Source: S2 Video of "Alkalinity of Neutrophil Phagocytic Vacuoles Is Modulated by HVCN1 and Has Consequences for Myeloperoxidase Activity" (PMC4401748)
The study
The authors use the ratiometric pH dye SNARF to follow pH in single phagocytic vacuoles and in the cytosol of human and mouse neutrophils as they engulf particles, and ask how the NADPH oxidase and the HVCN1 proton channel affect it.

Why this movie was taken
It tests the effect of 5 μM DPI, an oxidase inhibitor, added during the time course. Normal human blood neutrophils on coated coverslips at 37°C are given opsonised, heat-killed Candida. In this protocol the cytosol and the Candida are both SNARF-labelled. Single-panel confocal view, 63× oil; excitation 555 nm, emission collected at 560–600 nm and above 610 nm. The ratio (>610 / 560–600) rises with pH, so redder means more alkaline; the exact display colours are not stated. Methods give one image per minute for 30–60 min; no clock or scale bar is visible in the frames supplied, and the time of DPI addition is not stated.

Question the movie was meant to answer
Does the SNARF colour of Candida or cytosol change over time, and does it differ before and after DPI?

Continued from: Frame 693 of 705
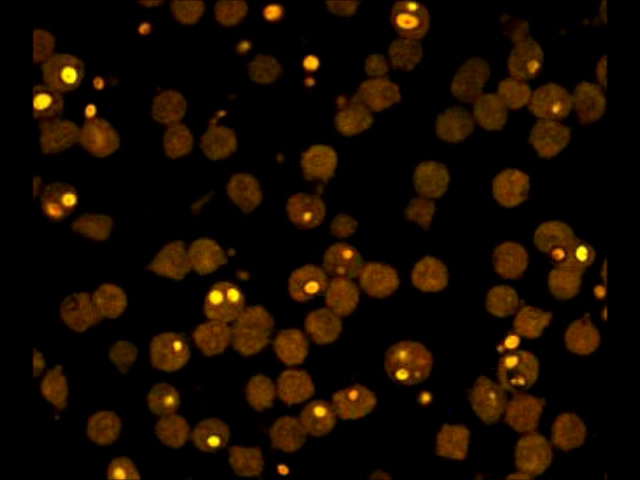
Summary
Neutrophils engulf opsonised Candida with actin-driven membrane. The oxidase then passes electrons into the vacuole, and its superoxide products consume protons there. Proton return through HVCN1, granule contents and V-ATPase pumping oppose this.

No clock is visible, so times are frame numbers; each image is held for about 15 frames, or about one minute if the stated rate applies. At frame 61 the cells were at baseline, and Candida arrived by frame 77. The first engulfed yeast had turned alkaline by frame 107. Others lagged: one kept the extracellular ratio at frames 137–151 and reached its full rise only by frame 197. Vacuoles were alkaline to differing degrees, and some loaded cells had a slightly lower cytosolic ratio.

The DPI label appears at frame 217. At frame 227 three tracked alkaline vacuoles were already falling, and by frame 271 they were near or below the ratio of free Candida. The central, doubly loaded neutrophil's cytosol went from below to above its neighbours'. Uptake continued to frame 647 without new strongly alkaline vacuoles. A few older vacuoles stayed high; one fell to a low ratio only by frame 617.

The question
Yes for the vacuole: Candida rose in SNARF ratio after uptake before DPI, while most free Candida did not. Tracked ratios then fell from about 3.6 to 1.2–1.6 between frames 211 and 271, and strongly high-ratio bodies dropped from about eleven to two. In the companion no-drug human movie (S1), high-ratio vacuoles remain to the end, so time alone does not explain the loss. A high-ratio yeast left bare when its neutrophil vanished (frame 227) fell at once to the free level, supporting a real pH signal. This is clear in direction but not in pH units. Late engulfed yeast read lower than free ones (frames 527–691), consistent with the acid vacuoles reported with DPI [PMC5564471]. However, the brightest yeast are saturated, some were equally low before uptake, and free yeast vary.

The cytosol is answered partly. Loaded cells were only slightly lower before DPI. A field-wide dip at frames 227–241, also in cells without yeast, was temporary; afterwards the median ratio settled a few percent above its earlier level. The one large change was in the central neutrophil. More alkaline cytosol with DPI is known from other work [PMC5564471], but DPI's off-target effects limit attribution to the oxidase.

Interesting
1. The central neutrophil's cytosol was more acidic than its neighbours' with two active vacuoles, became clearly more alkaline by frames 257–287, then eased back by frame 437. Stopping oxidase acid production while proton export continues could overshoot. I am confident of the change, less of the cause. Imaging many doubly loaded cells, with HVCN1 or Na⁺/H⁺ exchange blocked, would test it.

2. Vacuoles recovered at very different speeds. Some fell within two or three images; one at the field margin took from frame 227 to 617 and then read low, so its dye still worked. A yeast in the three-yeast cell, and one left after its host probably lysed, stayed high, where oxidised dye or weak signal is possible. Nigericin clamping at known pH would test the dye; bafilomycin would test V-ATPase.

3. Vacuoles often showed dark, roomy spaces before DPI (frame 197), while later yeast mostly fitted tightly (frame 437). Smaller vacuoles with DPI are known from other work [PMC5564471], consistent with oxidase-linked ion and water entry. Focus limits confidence here; z-stacks with a fluid-phase dye could measure volume.

4. Fewer neutrophils were elongated after DPI (frames 347–437) than before, yet they still engulfed yeast. DPI may impair polarity more than uptake, but time on glass or the addition itself could contribute. The S1 cells were already round, so vehicle controls and oxidase-deficient neutrophils given DPI are needed.

